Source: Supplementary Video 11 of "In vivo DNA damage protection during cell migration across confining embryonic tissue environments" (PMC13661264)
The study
The authors film neural crest cells migrating in live zebrafish embryos and ask how their nuclei respond to the tissue spaces they cross. Trunk neural crest cells move from a dorsal premigratory area into narrow spaces between the somites and the neural tube.

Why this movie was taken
To follow the nuclear envelope in migratory trunk neural crest cells. mRNA for Lap2β-EGFP, a protein that links chromatin to the nuclear periphery, was injected mosaically into sox10Kalt4 embryos, whose neural crest chromatin carries H2B-mCherry. After a title card, the left panel is the overlay and the right panel is Lap2β alone in grey. Frame labels give Lap2b in green and trunk neural crest (tNC) nuclei in magenta; the caption instead calls the neural crest green. Lap2β can also appear in cells that are not neural crest. Maximum projection, anterior left, dorsal up. Clock in mm:ss; the last frame reads 82:36; frame interval not stated. Scale bar 10 µm. Any white arrowheads were added by the authors.

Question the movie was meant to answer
How is Lap2β distributed around the nucleus of a migrating trunk neural crest cell, and does this vary with time or nuclear shape?

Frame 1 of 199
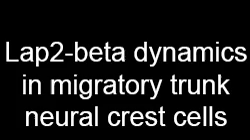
Trunk neural crest cells leave the dorsal premigratory area beside the neural tube and crawl ventrally through the narrow space between neural tube and somites. The nucleus is usually the largest and stiffest part of such a cell, so the cell must deform or reposition it to pass. Its mechanics depend on chromatin, on the lamina beneath the inner nuclear membrane, and on proteins that tie the two to that membrane. Lap2β is one of these: in other cells it spans the inner membrane and binds lamins and the chromatin-associated protein BAF. Cytoskeletal forces reach this shell from outside through LINC complexes.

Here Lap2β-EGFP should report the nuclear rim and H2B-mCherry the crest chromatin inside it, so a Lap2β-positive nucleus without H2B-mCherry probably belongs to a neighbouring tissue. The experiment asks whether Lap2β stays even around the nucleus or becomes enriched or depleted at particular places as the nucleus moves and changes shape. Local change could reflect protein redistribution, but also membrane folding or orientation, since a maximum projection keeps only the brightest level at each point and favours folded or edge-on envelope.

This frame is only the title card, naming Lap2β dynamics in migratory crest; no cell is visible yet, so the starting state of the nuclei remains unknown.

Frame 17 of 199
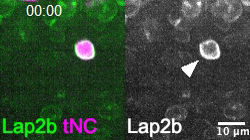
The tracked crest cell begins with an interphase-like nucleus: H2B-mCherry chromatin fills a compact, slightly angular body about 7–8 µm across, and Lap2β-EGFP encloses it in a continuous rim. That is the pattern expected of a protein held at the inner nuclear membrane by lamins and chromatin, so the envelope looks closed and neither stretched nor herniated. The weaker Lap2β signal over the chromatin probably comes largely from envelope above and below it, which a maximum projection brings into the same view.

The rim is not perfectly even. It looks somewhat heavier along the ventral side, near the authors' arrowhead, which could mean local enrichment or simply curved or folded membrane; one time point cannot decide.

Surrounding nuclei have fainter Lap2β rims and no H2B-mCherry, so they are probably non-crest neighbours. Their dimness could reflect a smaller share of injected mRNA or greater depth. Traces of H2B-mCherry at the dorsal edge suggest other crest cells there. This is the clock's zero, so no movement can be judged yet.

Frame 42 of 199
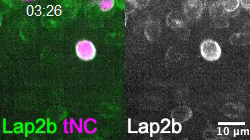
The crest nucleus relaxes rather than advances over these three and a half minutes: its angular corners smooth into a rounder, slightly oval outline, while its centre moves by well under 1 µm. Corners on a nucleus usually mark places where cytoskeleton or neighbouring tissue pushes or pulls, so their loss probably reflects an easing or evening out of those forces, although rotation of an irregular nucleus would look similar.

Lap2β still forms a closed rim, now somewhat broader on the ventral and posterior side, so the uneven distribution persists through the shape change. Lap2β signal over the chromatin has risen, probably because more envelope now faces the viewer or lies in the imaged depth; movement of the protein into the nuclear interior is less likely.

A second crest nucleus, also rimmed by Lap2β, appears at the dorsal edge. It may be following ventrally, but the faint neighbouring nuclei have changed too, so tissue or focus drift could also have brought it into view.

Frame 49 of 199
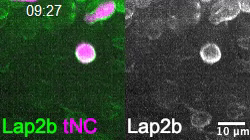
The second crest nucleus now pushes ventrally and anteriorly, led by a narrow tip. Only its ventral end was in the field at first, so part of its growth is the rear coming into view, but the tip itself advances and tapers mostly between about five and eight minutes, leaving a nucleus at least 12 µm long. Because the tracked nucleus moves only about 1 µm ventrally, tissue drift alone cannot explain this. Cytoskeletal pulling through LINC complexes, pushing from behind, or confinement could each draw out such a tip. Its chromatin extends into the tip, and Lap2β outlines it and forms bright streaks across the body, probably envelope folds or wrinkles, with a stronger ventral edge.

The tracked nucleus stays compact and nearly round, yet its Lap2β repeatedly favours the ventral side: a thick cap at five to six minutes thins, then a crescent is clear again, with a weak dorsal rim. Uneven Lap2β therefore does not require strong elongation. The signal over chromatin has fallen again, so its earlier rise was transient. Protein redistribution is possible, but nuclear tilt or rotation in projection could produce these changes.

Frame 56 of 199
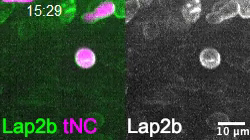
The tracked crest nucleus now edges ventrally, by a net 2 µm or so, mostly after about 11 minutes, while its more dorsal follower hardly shifts, so whole-tissue drift is unlikely. It lengthens slightly along its path, then is round again, suggesting modest, reversible loading. Its Lap2β still favours the ventral half, but the crescent changes into a transverse band and finally a short bright bar inside the outline. A fold or groove in the envelope fits that bar best. Part of the earlier "cap" may therefore have been folded or tilted membrane, though local protein enrichment remains possible.

The follower's nucleus is now waisted: a small anterior-ventral lobe, fainter in H2B-mCherry, joins a larger rear body, and Lap2β encloses both without a visible gap. This fits passage through a tight spot, with the thinner lobe holding less chromatin in depth. Its surface streaks have faded, perhaps as wrinkles flattened. A neighbour lacking H2B-mCherry also shows bright internal Lap2β bars, so such features are not unique to crest.

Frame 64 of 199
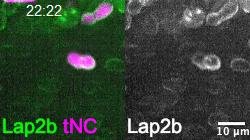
The tracked crest nucleus now pushes a chromatin-filled lobe anteriorly. It turns angular at about 18 minutes, buds just before 20, and by 22:22 has two lobes spanning 10–12 µm. The rear edge barely moves while the rear body shrinks, so contents are probably flowing through a constriction into the lobe; a second nucleus sliding from behind is less likely.

Lap2β is strikingly uneven: bright around the rear body and at the junction, weak around the new lobe, although H2B-mCherry is strong enough to fill the display range in both. The lobe is therefore not short of chromatin, but the two levels cannot be compared. Newly expanded envelope may carry diluted Lap2β while lamina holds much of it behind; in cultured cancer cells lamin-B itself dilutes where the envelope curves strongly (PMC8928808). A bleb with locally weakened lamina is another possibility. The nucleus's summed Lap2β signal also falls by about a quarter, mostly after 18 minutes, while the follower's falls by only about an eighth. Shared bleaching therefore does not explain it all; membrane turning away from edge-on view, depth, or real loss from the envelope could. The internal bar disappeared before budding, so an unfolding wrinkle may have supplied membrane.

The follower stays waisted. Its anterior lobe reaches up to 3 µm further at 20:39 and then draws most of the way back, so its passage is held up rather than still.

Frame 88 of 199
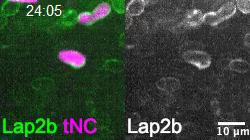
The tracked crest nucleus completes the transfer it began: the rear body empties into the anterior lobe, then the two merge. At 23:14 the front lobe, marked by the authors, is the larger one, while the rear is a small Lap2β-positive ring. By 24:05 the internal boundary has gone, leaving a bean-shaped nucleus about 10 µm long with only a ventral indentation. Its rear edge advances 3–4 µm; some neighbours drift anteriorly too, so part of this is tissue movement. Rear contraction, frontal pulling or elastic recoil after a constriction could each drive it.

Lap2β does not even out as quickly as shape. It stays weak at the anterior tip and strong along the ventral-posterior edge, as slow exchange of lamina-tethered protein or compacted rear membrane would leave it. The total also keeps falling: the nucleus now carries only about half the Lap2β signal it had at 17 minutes, with its area and visible H2B-mCherry almost unchanged, while the follower's signal holds. Bleaching therefore cannot explain the loss, and sinking is less likely, though clipped H2B-mCherry could hide some of it. Protein leaving the envelope, perhaps into connected ER, or membrane unfolding away from edge-on view, would fit. Passage of the main body makes a small isolated bleb less likely.

The follower keeps its waist, but its anterior lobe is rounder with more H2B-mCherry, so chromatin may still be entering it.

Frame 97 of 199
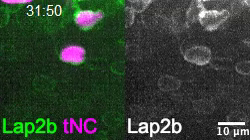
The tracked crest nucleus now recovers rather than advances: its bean shape shortens and rounds, mostly between about 25 and 28 minutes, and a brief posterior corner at 29:15 smooths again. Its centre shifts only about 1 µm, slightly dorsally, so the load that drove the transfer has probably eased, letting nuclear elasticity restore a compact form. Lap2β begins to even out along with this: the anterior rim fills in and the ventral-posterior crescent weakens, though the ventral side is still clearly stronger than the dorsal at 31:50. The total Lap2β signal, roughly halved during the transfer, stays flat, so the protein is being spread around the rim rather than restored. Unfolding of crumpled rear membrane, or lateral spread of loosely held protein, fits this better than firm tethering, though nuclear rotation could contribute.

The follower was paused, not permanently stalled. Its anterior-ventral lobe swells with H2B-mCherry, mostly after 28 minutes, while its rear shrinks to a tapered tail, so its contents appear to pass forward too. Here Lap2β is bright around the leading lobe, so a depleted front is not universal; however, a strongly labelled structure lacking H2B-mCherry now abuts its anterior-dorsal side and may add signal there.

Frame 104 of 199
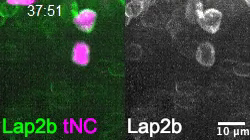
The tracked crest nucleus swaps its long axis from anteroposterior to dorsoventral. Its posterior end briefly tapers at 33:33, it is nearly round by 35:16, and it ends about 8–9 µm tall. No oblique oval is seen on the way, so reshaping explains this better than simple in-plane turning. Its centre moves about 3 µm posteriorly, mostly because the anterior edge retreats. Some neighbours also shift, so part may be tissue movement; otherwise the pull or squeeze on this nucleus has probably changed direction. The Lap2β rim stays closed. Its ventral bias lasts until about 35 minutes and is gone by 37:00, some 13 minutes after the transfer ended, so evening out lags well behind rounding. The rim then stays fairly even while the nucleus lengthens, so changing shape alone does not polarise it.

The follower finishes its transfer: its posterior tail shortens after 32:41 and is gone by 35:16, leaving a compact body that tapers ventrally. Lap2β is bright at that ventral tip, away from the unlabelled-chromatin structure on its anterior-dorsal side. That makes overlap with this structure an unlikely cause there, though folded membrane could still concentrate the signal.

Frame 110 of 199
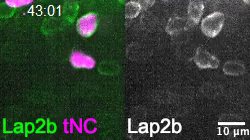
The tracked crest nucleus rounds up, then is rapidly redrawn along a new axis. A dorsal-posterior bulge at 38:43 gives way to an oblique oval and a nearly round body by 40:26. After 41:18 the dorsal-anterior end thins to a faint taper, and by 43:01 the nucleus is a wedge about 9 µm long pointing ventrally and posteriorly. Its centre moves about 2 µm ventrally overall. An unlabelled-chromatin neighbour drifts anteriorly meanwhile, so shared drift cannot explain the posterior extension. Pulling at the tip or squeezing of the dorsal end would both fit.

Lap2β becomes uneven again: brighter ventrally, with internal streaks and a weak dorsal peak extending slightly beyond the dense chromatin. Slack or folded envelope left as chromatin shifts ventrally is plausible, though thin chromatin there may be too dim to see.

The follower smooths into an egg shape and moves about 2 µm ventrally; its internal Lap2β band fades, probably as a fold opens. The structure beside it now resolves as a rimmed, probably non-crest nucleus.

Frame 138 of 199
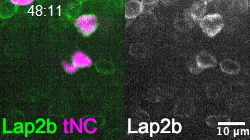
The tracked crest nucleus sends a new lobe anteriorly and ventrally, opposite its posterior wedge, and for a time stretches both ways. A strong Lap2β streak marks the anterior-ventral corner at 43:53, a small bud is clear there by 44:44, and by 46:28 the lobe measures about 6 by 3 µm and the whole nucleus over 12 µm, with the wedge still extended. The posterior tip then withdraws slightly at 48:11, where the authors hold and mark the frame. The main body keeps most of the chromatin, so a small volume has probably been pulled or squeezed through a narrow neck within about two minutes.

Lap2β repeats the pattern of the first budding: weak and diffuse in the lobe, strong along the body's ventral edge and brightest at the neck, where membrane may crowd or fold. This supports dilution in newly expanded envelope. This lobe also has dimmer H2B-mCherry than the body, so thinness or depth could contribute. Because the Lap2β edge seems to cross the junction, a separate, partly overlapping crest nucleus is not excluded.

The follower broadens dorsally and tapers ventrally, with Lap2β bright at both ends, but hardly advances.

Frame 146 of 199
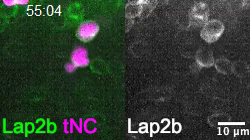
The tracked crest nucleus does not repeat its earlier transfer: over seven minutes its anterior-ventral lobe shortens from about 6 to 4 µm and rounds into a bud, while the main body stays behind. The body loses its posterior wedge, rounds up, then grows dorsoventrally to about 8 µm. Some lobe contents may have returned, but simple rounding could also shorten it. The pull that drew it out has probably eased, with the narrow neck persisting.

Lap2β stays faint in the bud and strong along the body's ventral edge, which still crosses the neck, so persistent depletion in a bleb or a separate chromatin body both remain possible. The dorsal rim also weakens as the body extends that way, which fits dilution in expanding envelope, though tilt could mimic it. A late posterior-ventral corner appears as a non-crest nucleus closes in, hinting at local crowding.

The follower rounds into an oval and advances about 2 µm ventrally, its Lap2β rim closed but still ventrally biased.

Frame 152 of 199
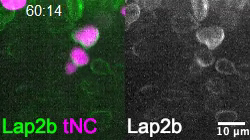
The follower now closes on the stalled tracked nucleus and deforms as it arrives. It advances about 2 µm ventrally, mostly before about 57 minutes. Its oval then becomes a rounded triangle, with an anterior corner and a blunt ventral tip that nearly touches the nucleus ahead. The notch between these corners, clear by 59–60 minutes, suggests local indentation or pulling in two directions; pressure from the cell ahead is possible, but no cell borders are labelled. Lap2β rises across its face and stays strong at the ventral tip and posterior rim, while at the anterior corner it extends beyond the dense chromatin. Flattening or tilt, with slack envelope at that corner, could explain this.

The tracked body loses its posterior-ventral corner by about 58 minutes and settles into a short oblique oval, so that load was transient. Its bud neither empties nor grows, and Lap2β remains weak there but bright beside the neck, though fluctuating. After about 15 minutes with no evening out of Lap2β into the bud, a persistent Lap2β-poor bleb or a separate chromatin body remains possible.

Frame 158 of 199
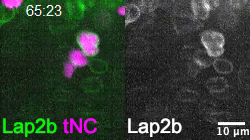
The follower's nucleus now squeezes into the gap beside the tracked nucleus. It advances about 3 µm ventrally and, between 63:40 and 64:32, loses its anterior corner while a ventral lobe forms below a sharp posterior notch. By 65:23 the waist is shallower. So rapid a change fits chromatin flowing past a local constriction, pulled from ahead or squeezed from behind; rotation could exaggerate it. The labelled non-crest nucleus meets the lobe below the notch, so an unlabelled structure may be indenting it. Lap2β outlines both lobes, brightest at the notch, where membrane probably folds. A new lobe therefore need not be Lap2β-poor.

The tracked body briefly flattens along the arriving nucleus, suggesting compression, then becomes compact again. Its bud, static until 64:32, stretches ventrally to roughly 6 µm, so the load there has probably returned, although a separate chromatin body could also elongate. Lap2β stays concentrated near the neck and faint around the bud, with the body's dorsal rim now weaker too.

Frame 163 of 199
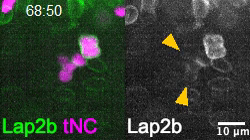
The tracked crest nucleus resumes its passage and branches. Its ventral lobe lengthens, a fainter anterior-dorsal lobe sprouts at about 68 minutes, and by 68:50 the ventral lobe has rounded to roughly 5 µm while the rear body has shrunk from about 6 to under 5 µm. This reciprocal change makes the separate chromatin body I kept open less likely: contents are probably flowing forward through the neck. The fork could reflect pulls in two directions or two gaps open to the nucleus; in leukocytes, nuclei can extend into competing paths this way, but here cell protrusions are unlabelled.

Both lobes, marked by the authors, remain Lap2β-poor, while a bright bar persists at the rear body's ventral edge by the neck. Retention behind and dilution in new envelope fit, though the dorsal lobe's dim H2B-mCherry suggests thinness contributes.

The follower advances about 1 µm as its ventral lobe widens to form a blocky, two-notched nucleus, Lap2β bright at the waist. The non-crest nucleus below flattens obliquely, suggesting mutual compression.

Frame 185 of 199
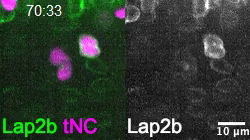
The tracked crest nucleus completes a second transfer, quickly: in under two minutes its rear body empties and its posterior edge advances about 5 µm. Most of the contents seem to enter the anterior-dorsal lobe, which grows from a faint bud to roughly 6 µm, while the ventral lobe stays about 5 µm. A curved chromatin bridge joins them around an anterior notch, so neither branch has won; an obstacle in the notch or pulls in two directions could hold this shape.

Lap2β does not stay as a bright rear cap. The bar by the old neck is gone, leaving a weak rim and a small focus at the notch, where chromatin is sparse and membrane is probably gathered. Firm retention behind now looks less likely. The nucleus's summed Lap2β signal drops by about 40% while its H2B-mCherry drops by about 15%, so simple spreading around the rim is not enough: folds opening away from edge-on view, loss from the envelope and some increase in depth could all contribute. Bleaching alone would not spare the follower, whose signal barely changes.

The follower smooths toward an oval with a slight posterior notch and does not enter the vacated space, so direct pushing by its nucleus is an unlikely driver.

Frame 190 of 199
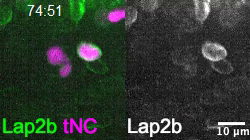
The tracked crest nucleus begins to shift toward the anterior-dorsal branch of its fork. That lobe grows from about 6 to nearly 7 µm and edges anteriorly, while the ventral lobe shrinks from about 5 to 4 µm, its tip withdraws about 1 µm and the bridge thins. Some chromatin is probably passing back through the bridge, either because the ventral pull has weakened or because the other branch meets less resistance. The ventral lobe loses about twice the area that the other gains, however, so part of it is probably turning or leaving the imaged depth. Lap2β fades at the notch to a diffuse patch, with only a faint rim around the larger lobe. Its total has stayed low but steady since the second transfer, so no strong rim has returned.

The follower's nucleus loses its posterior notch by about 72 minutes and, mostly after 73, its dorsal end draws down about 3 µm while its ventral edge advances only about 1 µm. It becomes an anteroposterior oval above the non-crest nucleus, which barely moves and may block it. Its visible area drops from about 52 to 44 µm² as it does so, as turning or sinking would cause. Its internal Lap2β foci fade into a smoother closed rim, as expected if folds open.

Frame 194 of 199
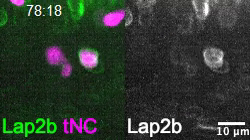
The follower's nucleus now gets past the position where I thought it might be blocked. Its anteroposterior oval, about 9 µm long, rounds up over the first two minutes, then becomes a compact, angular body about 7 µm across whose dorsal and ventral edges both shift ventrally by 2 µm or more. The dorsal neighbours barely move, so this is not tissue drift. It increasingly overlaps the non-crest nucleus without driving it ventrally, so it is probably slipping past at another depth or indenting it. Its visible H2B-mCherry falls by about a tenth, consistent with a change in depth. Lap2β remains closed around it but patchy, and dorsally extends beyond the dense chromatin, as slack or tilted envelope would.

The tracked nucleus pauses with its fork unresolved: the ventral lobe shrinks slightly, then partly recovers, while the anterior lobe stays near 7 µm. Its Lap2β rim has not strengthened. Its H2B-mCherry is also dimmer than before the fork, so this nucleus probably lies deeper or is thinner now, and the weak rim cannot be read as protein loss alone.

A crest nucleus already at the posterior-dorsal edge comes further into view and another shows again at the anterior-dorsal edge; the fully visible one has no obvious Lap2β rim, consistent with mosaic labelling.

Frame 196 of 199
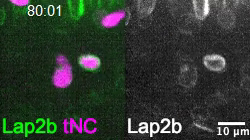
The tracked crest nucleus abruptly resolves its fork, but through the ventral branch, so my reading that the anterior-dorsal branch was winning was wrong. By 79:09 the ventral lobe has lengthened and the bridge thickened. By 80:01 this lobe is about 7 by 8 µm and its tip has advanced roughly 4 µm, while the other lobe has shrunk to a dim remnant of about 4 µm. This reciprocal change means chromatin probably streamed back through the bridge within two minutes, drawn by a renewed ventral pull or squeezed from the retracting branch. Retraction of a competing protrusion would fit, but cell edges are unlabelled.

Lap2β now outlines the filled ventral lobe with a faint closed rim and a brighter patch at the neck, where membrane is probably gathered. Visible area grows by about a fifth, H2B-mCherry by about 40% and Lap2β by about 70%. Chromatin cannot be made that fast, so some of the nucleus has come back into the imaged depth or turned toward the viewer, and the weak Lap2β of the forked stage was at least partly a depth effect.

The follower flattens into an anteroposterior oval: its dorsal edge descends about 2 µm, its ventral edge less than 1 µm, and its visible area falls to about 35 µm². Lap2β thickens dorsally beyond the dense chromatin, as slack or tilted envelope would.

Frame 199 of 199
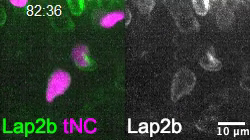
The tracked crest nucleus draws its last dorsal remnant into the ventral branch, mostly by 80:53, and becomes a teardrop 12–13 µm long with a ventral-anterior tip that has advanced roughly 5 µm. This confirms one forked nucleus and suggests the pull is now ahead. Lap2β outlines it in a thin, nearly even rim that reaches the tip, and the neck patch is gone, as expected if gathered membrane unfolded. Its Lap2β and H2B-mCherry keep rising together, and Lap2β is back to its pre-fork total, so much of the dimming during the fork was reversible and probably came from depth or tilt.

The follower's nucleus reverses direction. A faint lobe emerges dorsally and anteriorly at 80:53, and by 82:36 holds nearly all the visible H2B-mCherry. Lap2β stays largely behind in a crumpled, chromatin-poor ventral-posterior shell, brightest at the junction, and is weak around the lobe. Fast chromatin flow into an envelope with diluted Lap2β would explain this, as would herniation through a rupture, which no marker here can test. Both signals also fall sharply, H2B-mCherry by about a third and Lap2β by half, so the nucleus is probably sinking or turning out of view as well. The shell overlies the last seen position of the non-crest nucleus, whose rim may supply part of its faint outer arc, and a Lap2β-negative crest nucleus arriving over the follower is not excluded. Lap2β polarity therefore accompanies some rapid transfers, not elongation itself.

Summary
Trunk neural crest cells must bring a large nucleus through narrow tissue spaces. In this movie the nuclei do so in bursts: chromatin enters a lobe, passes a neck, and the rear empties. The tracked nucleus began compact with a closed Lap2β rim (0:00), budded anteriorly just before 20 minutes, had two lobes by 22:22 and merged by 24:05. During that squeeze its summed Lap2β signal roughly halved. It rounded up over the next few minutes, but its rim became even only by about 37 minutes and the lost signal did not return. A second bud was out by 44:44 and stayed small for over 20 minutes, then the nucleus forked (68:50). The rear emptied in under two minutes, and at about 80 minutes chromatin switched into the ventral branch, giving a ventrally pointed teardrop by 82:36. The follower crept through its own waist until about 35 minutes, advanced ventrally, then reversed dorsally from 80:53. Pulling through LINC complexes, squeezing from behind and tissue confinement could all drive this; cell edges, cytoskeleton and most surrounding tissue are unlabelled.

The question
Partly answered. Lap2β usually forms a closed rim, but its distribution varies over time and is most uneven when nuclei lobe or fork. New lobes of the tracked nucleus are Lap2β-poor, with signal concentrated on the rear body or neck (frames 64, 138, 163), and the rim evens out after rounding (frames 88–104). Elongation alone does not predict polarity: the final teardrop has a nearly even rim (frame 199), nearly round nuclei can carry a crescent (frame 49), and the follower's leading lobes were sometimes bright (frames 97, 158). The amount of Lap2β signal changes too, in steps during transfers that the follower does not share. Projection, folds, tilt and depth prevent a firm distinction between protein redistribution and membrane geometry; H2B-mCherry is often clipped, so it is an imperfect depth control, and only two nuclei were followed closely.

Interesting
1. The nucleus held two competing lobes for about 11 minutes, then moved into the branch that had been shrinking. The nucleus may sample alternative paths, or simply follow competing protrusions. I am confident of the fork and switch, but not of the cause. Imaging membrane and actin or myosin with the nucleus, then ablating one protrusion, would test it.

2. The follower's chromatin moved dorsally within about two minutes, leaving a crumpled, Lap2β-rich, chromatin-poor shell. This could be fast flow into a diluted envelope, or herniation through a rupture, but both signals fell and a neighbour's rim lay at the same place, so depth and overlap contribute. Rupture is speculative: in companion movies of other cells, nlsGFP stayed nuclear and cGAS-GFP stayed low over chromatin in similarly lobed crest nuclei. Combining those reporters with Lap2β and a lamin marker in one cell, in three dimensions, would decide.

3. The tracked nucleus lost about half its Lap2β signal between 17 and 24 minutes, with area and visible H2B-mCherry almost unchanged and the follower's signal steady, and did not regain it. The later drop during the fork was different: it reversed as H2B-mCherry also rose, so depth or tilt probably explains much of it. The first loss could be Lap2β leaving the envelope for the ER, or folds opening. I am confident of the drop, not of its cause. FRAP or photoconversion of Lap2β before a squeeze, with a second inner-membrane marker and full stacks, would test it.

